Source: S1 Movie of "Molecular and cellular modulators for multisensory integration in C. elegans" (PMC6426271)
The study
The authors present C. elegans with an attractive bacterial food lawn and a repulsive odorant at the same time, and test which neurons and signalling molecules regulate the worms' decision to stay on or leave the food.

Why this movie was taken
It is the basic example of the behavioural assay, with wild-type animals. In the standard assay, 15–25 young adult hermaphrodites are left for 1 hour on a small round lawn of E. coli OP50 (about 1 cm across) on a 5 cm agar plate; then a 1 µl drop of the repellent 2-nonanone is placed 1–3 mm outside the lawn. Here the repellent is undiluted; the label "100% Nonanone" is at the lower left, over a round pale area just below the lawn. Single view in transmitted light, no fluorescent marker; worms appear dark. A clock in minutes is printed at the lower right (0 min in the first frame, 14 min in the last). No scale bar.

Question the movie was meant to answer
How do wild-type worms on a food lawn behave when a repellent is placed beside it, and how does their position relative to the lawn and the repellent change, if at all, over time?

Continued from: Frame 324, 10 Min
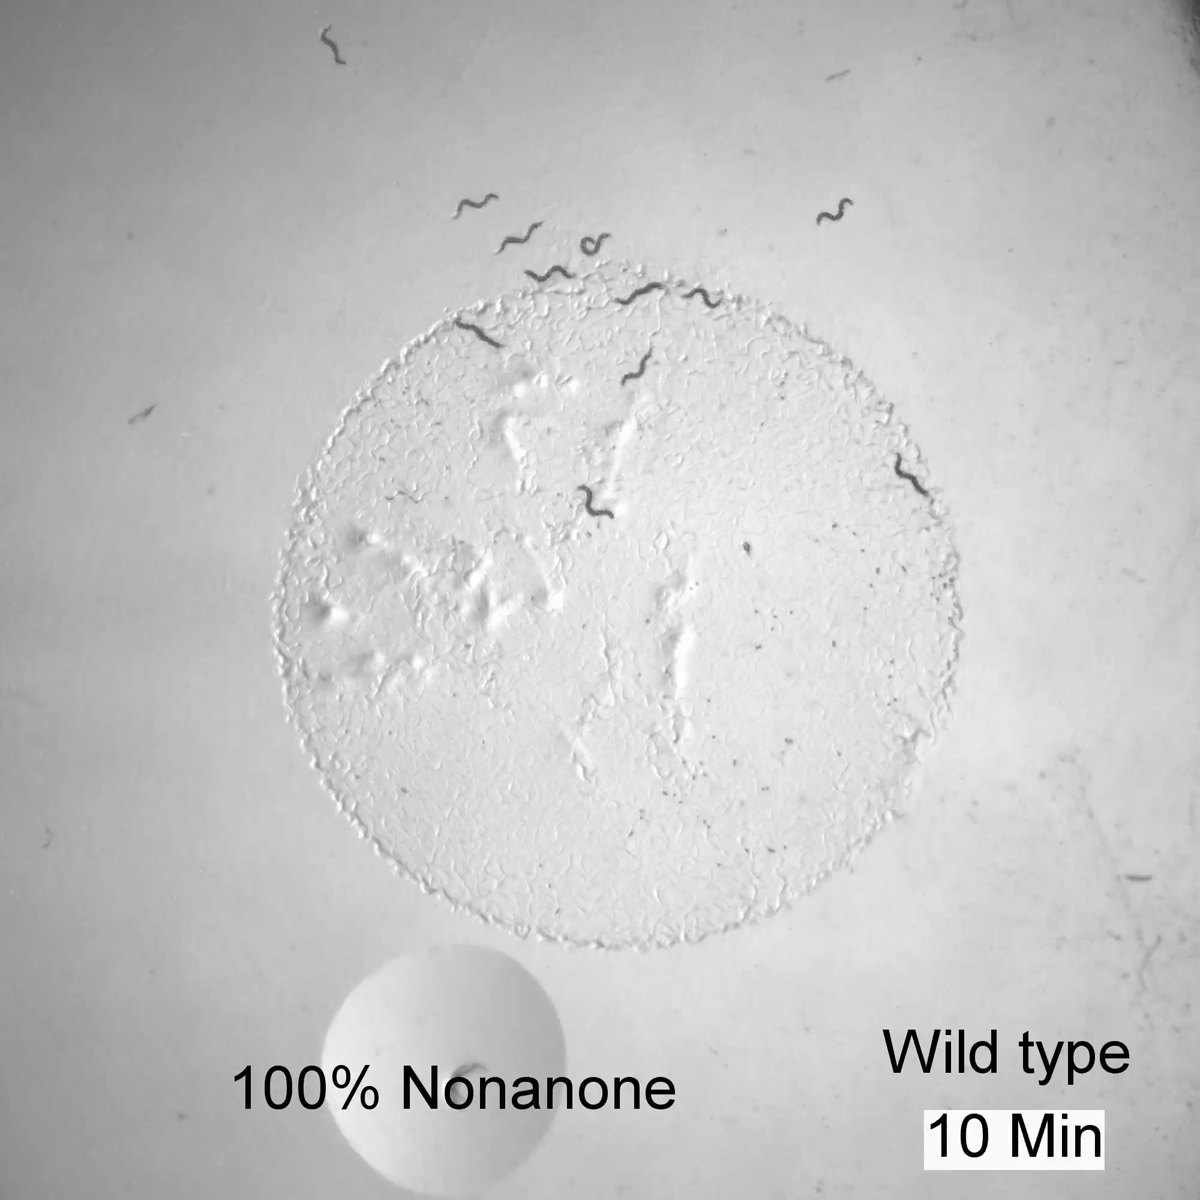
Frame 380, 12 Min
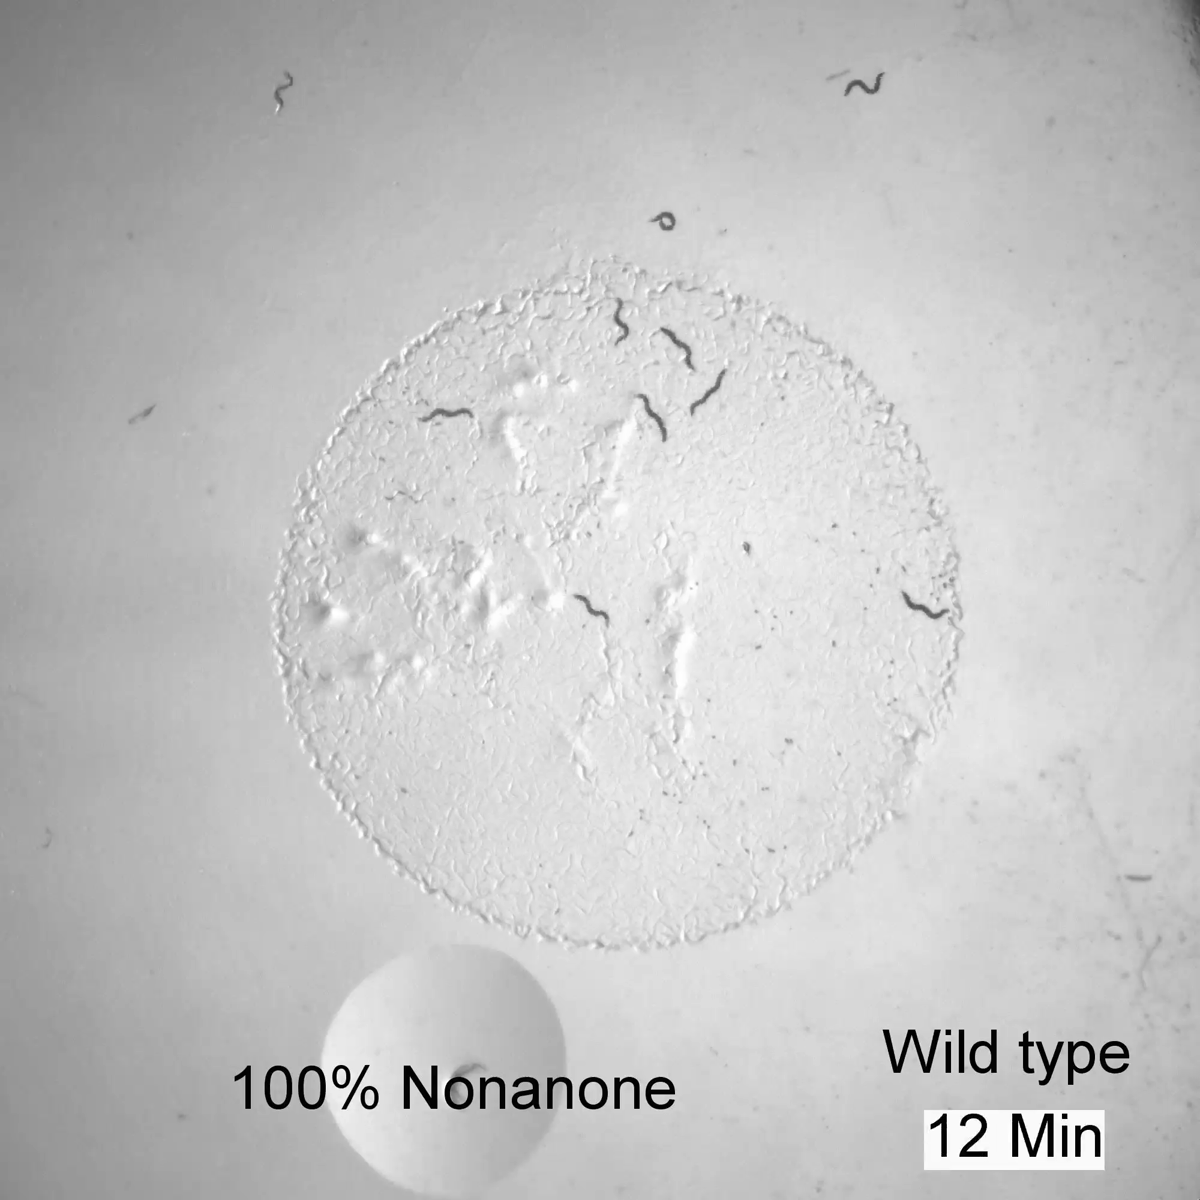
Food and avoidance are dividing the group that crossed the border around 10 min: some regain the lawn, but the net result is further loss. The worm beyond the farther flank ran on to the field edge and left view at about 11.6 min. The worms off the far rim turned and tangled with others just outside the food, in repeated coils, and then parted. One ran straight out and left view a few seconds after the flank worm, a second followed more slowly and is now far out, and others slipped back across the rim. Ten worms remain of twelve, seven of them within the lawn.

The other distant animal is the one already wandering there at 10 min, so it has been off food for about three minutes without running away or coming back. In other work, excursions from a lawn without repellent typically last 1-2 min (PMC10752585), so lingering odour may be keeping this worm from returning, or it may simply have lost the food cues. A further worm has hovered just outside the far rim and is curled in a ring, undecided.

On the food, worms have spread inward from the rim. Two in turn reached about the lawn's midline, slightly deeper than any before, and another crept down the farther flank to a similar level. Partial sensory adaptation or falling odour concentration could permit this, but the area nearest the drop remains empty, so avoidance persists.

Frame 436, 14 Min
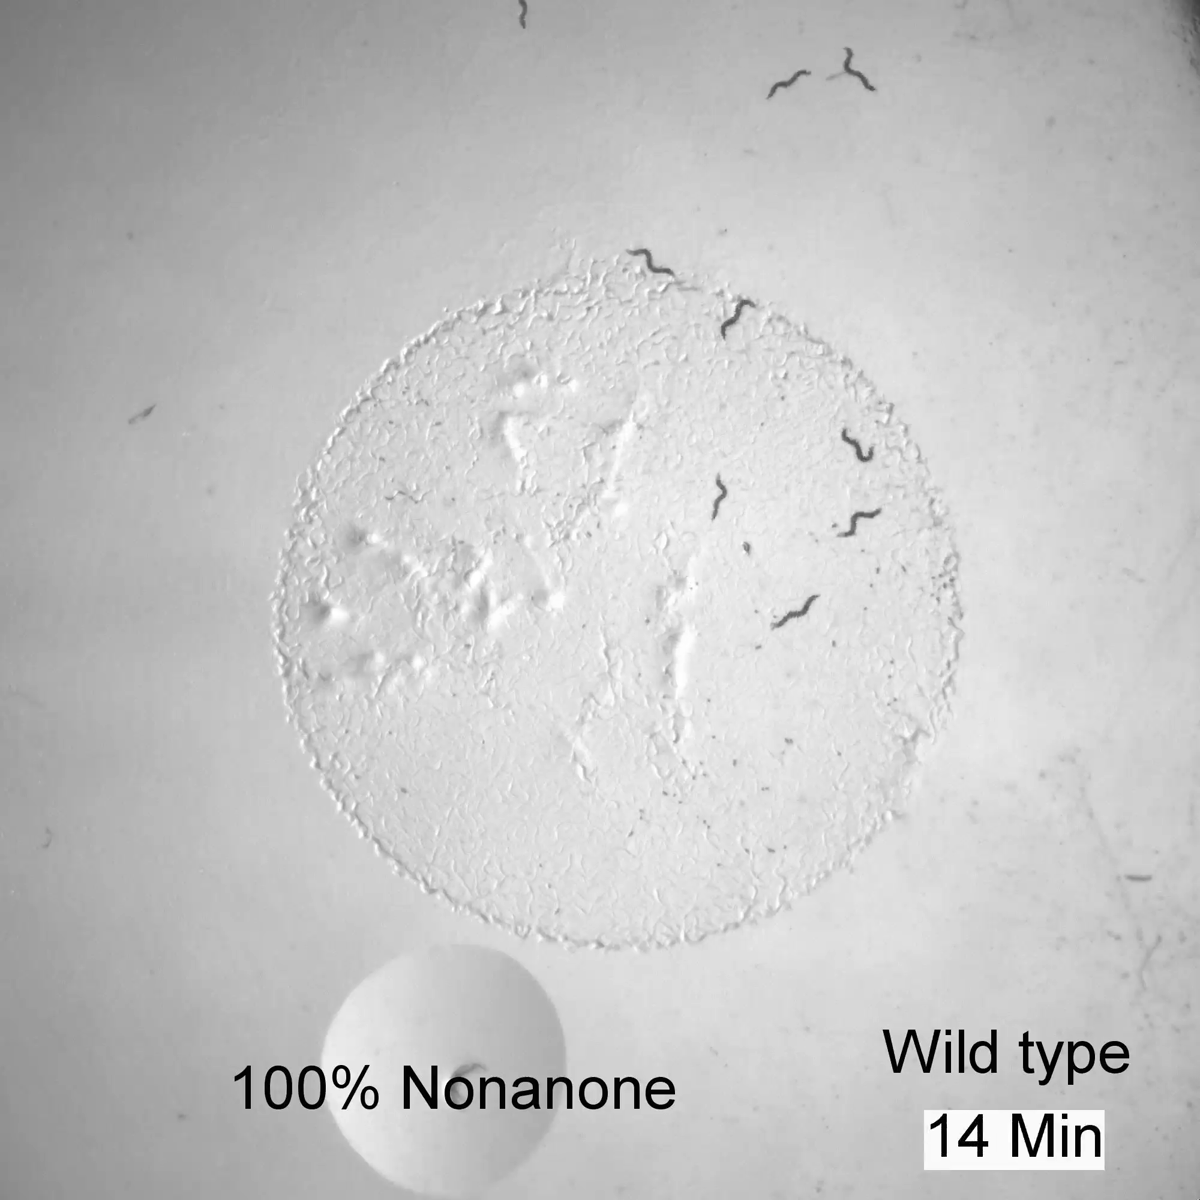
Avoidance takes two more worms off the food, while retention still holds a minority. Just before 13 min an animal left the far rim and ran outward; near the field edge it turned, came part of the way back, curled, and then ran off again, so it is now at the edge. About half a minute after it left, another crossed the far rim, ran outward and curled into a ring, probably an omega turn, then moved sideways rather than returning. The long-term wanderer finally left the field shortly before 13 min, after more than three minutes off food. Three worms are now far out, and the worm curled outside at 12 min regained the food.

The remaining worms drained from the lawn's nearer flank toward the farther one, a shift down the likely odour gradient that continued avoidance could explain, though with six worms chance could too. The worm at the midline went slightly deeper, the closest any came to the drop in the movie so far, then withdrew; another now sits at a similar depth. Any adaptation therefore seems partial, and the area nearest the drop stays empty.

Nine worms remain in view, against about 18 earlier, and only six are on the lawn or its rim. Prolonged exposure thus seems to tip the balance toward leaving through repeated, reversible excursions, not one collective escape, though worms beyond the field could still return.

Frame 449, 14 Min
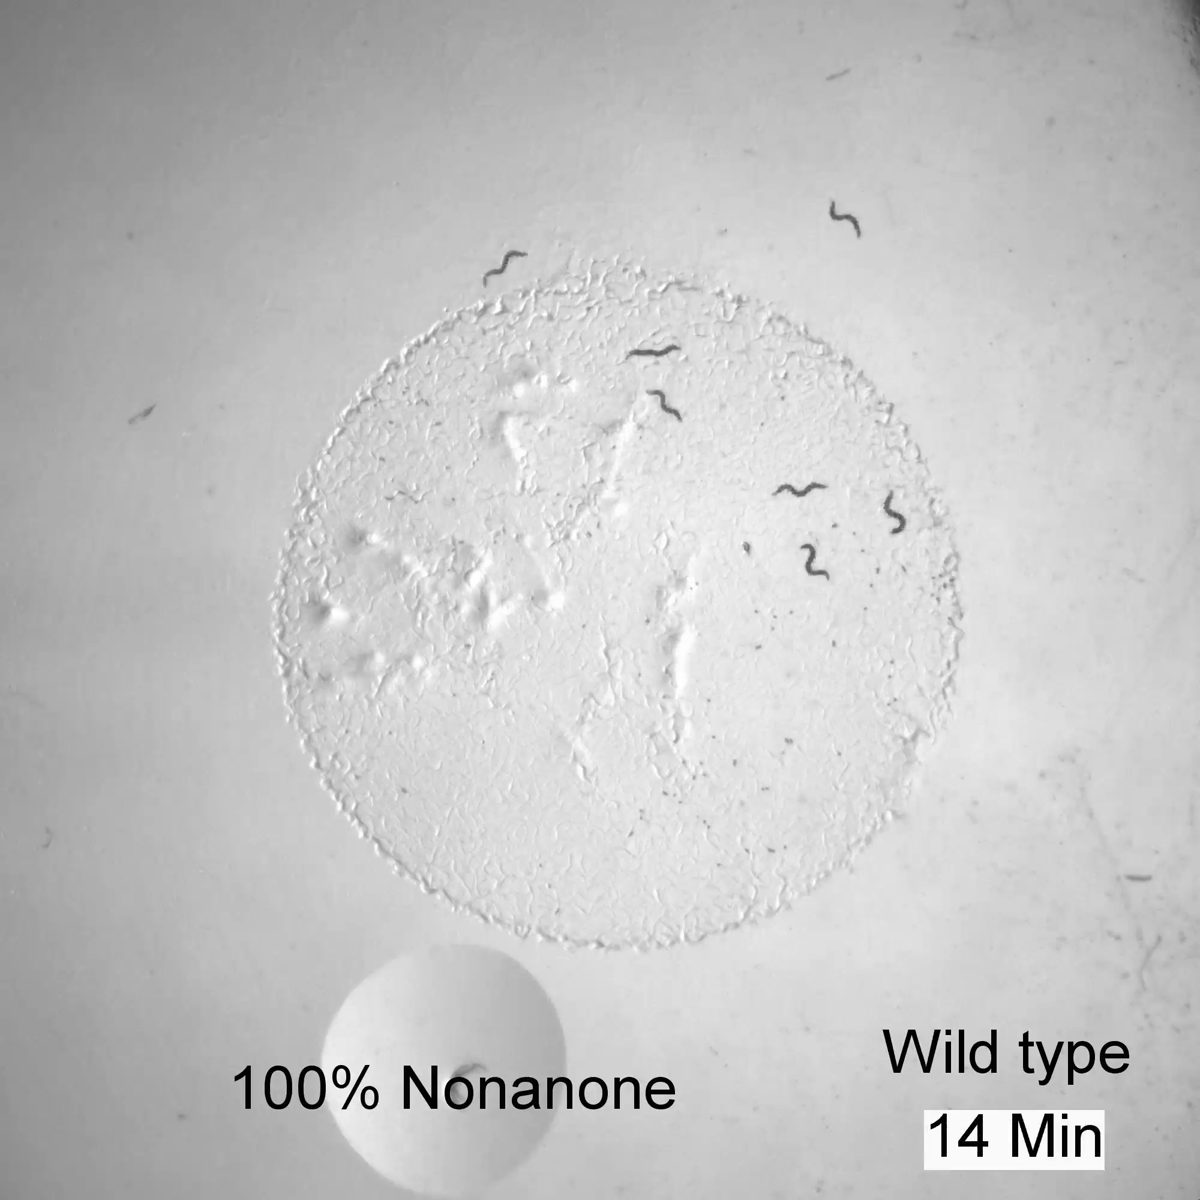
Food and avoidance are still pulling individual worms in opposite directions, and reorienting turns redirect them both ways. One distant animal curled, probably in an omega turn, then crawled about half of the way back to the lawn, while its neighbour lingered and curled at the field edge before leaving view. Being far out therefore need not commit a worm to leaving. Diffusing food odour could guide the return, although a chance heading is also possible.

The worm straddling the far rim stepped out but then followed the border closely instead of running outward, which suggests bacterial cues still hold it. Another coiled at the rim and turned back into the food.

Three worms on the lawn are moving toward its centre or nearer flank, which argues against a steady sideways drift down the gradient. Yet the deepest worm withdrew, leaving the facing half empty: avoidance persists. Seven worms remain in view, five of them on food.

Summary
Wild-type worms balance food cues, which favour local movement on bacteria, against 2-nonanone. In other work ASH turns rising odour into turns, and AWB prolongs runs as odour falls (PMC5441874). At 0 min nearly all of about 18 worms were on the lawn, unevenly spread, with the half facing the drop almost empty. Within about 30 s they retreated to the rim farthest from the drop and mostly stopped there. For the next minutes they probed bare agar and came back, and two or three worms from beyond the field even joined the lawn, so food prevailed. The first worm to leave for good crossed the rim just before 4 min; two had left the field by 6 min. Leaving was fastest from 6 to 9 min, when about nine runs went off the field, partly in bursts of three and mixed with returns. By 10 min half of the roughly 12 in view were outside; some of that wave regained the food, but at least two left. Leaving continued more slowly, and at 14 min seven worms remained in view, five on food. Some worms ventured to mid-lawn, but the region nearest the drop stayed empty. Downstream circuits probably set this shifting balance; the movie shows only behaviour.

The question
Wild-type worms first move away from the repellent while staying on food, then leave individually over several minutes. The frames at 0 and 3 min show the shift from a scatter across the far half to a group mostly at the far rim. The 6 min frames show most worms still on the lawn and single animals at the field edge. The 10 and 14 min frames show fewer worms on food. This timing agrees with other work, in which hermaphrodites typically leave an OP50 patch within 10-15 min of adding 2-nonanone (PMC9375158). The movie answers the positional question clearly and the leaving question fairly well, although some worms cross the field edge and come back, so exact departures are uncertain by one or two. Without a no-repellent control, it cannot prove that the odour causes all of the leaving; on food alone leaving is described as rare (PMC10752585). In the companion movie with benzaldehyde, worms at 0 min are spread over the whole lawn, including the half facing the drop, and gather at the far side only over several minutes. That makes it more likely that the uneven start here was already a fast retreat.

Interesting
1. The worms retreated within half a minute, but the first lasting departure began near 4 min and most came between 5 and 9 min. Fast steering and slower suppression of food retention may be separate processes. The delay is fairly clear; its cause is a guess. Imaging ASH, AWB and downstream interneurons during constant odour, with drop-free controls, would test it.

2. Worms crossed the rim in bursts, and coiled animals then either left or returned. Most leavers ran off within about half a minute, but one wandered on bare agar for more than three minutes before leaving view. Exit heading after a turn may decide the outcome, while a shared odour fluctuation, contact between worms or chance could synchronise crossings. I am moderately sure of the bursts and less sure of identities where worms touched. Tracking single and grouped worms, and comparing intervals with a random model, would separate these.

3. Some worms moved inward to about mid-lawn while others left, yet none stayed in the facing half. Partial adaptation, fading odour or individual differences in sensitivity could explain this. The limit is clear; the mechanism is not. Measuring odour over time, adding a fresh drop and retesting individuals would help.

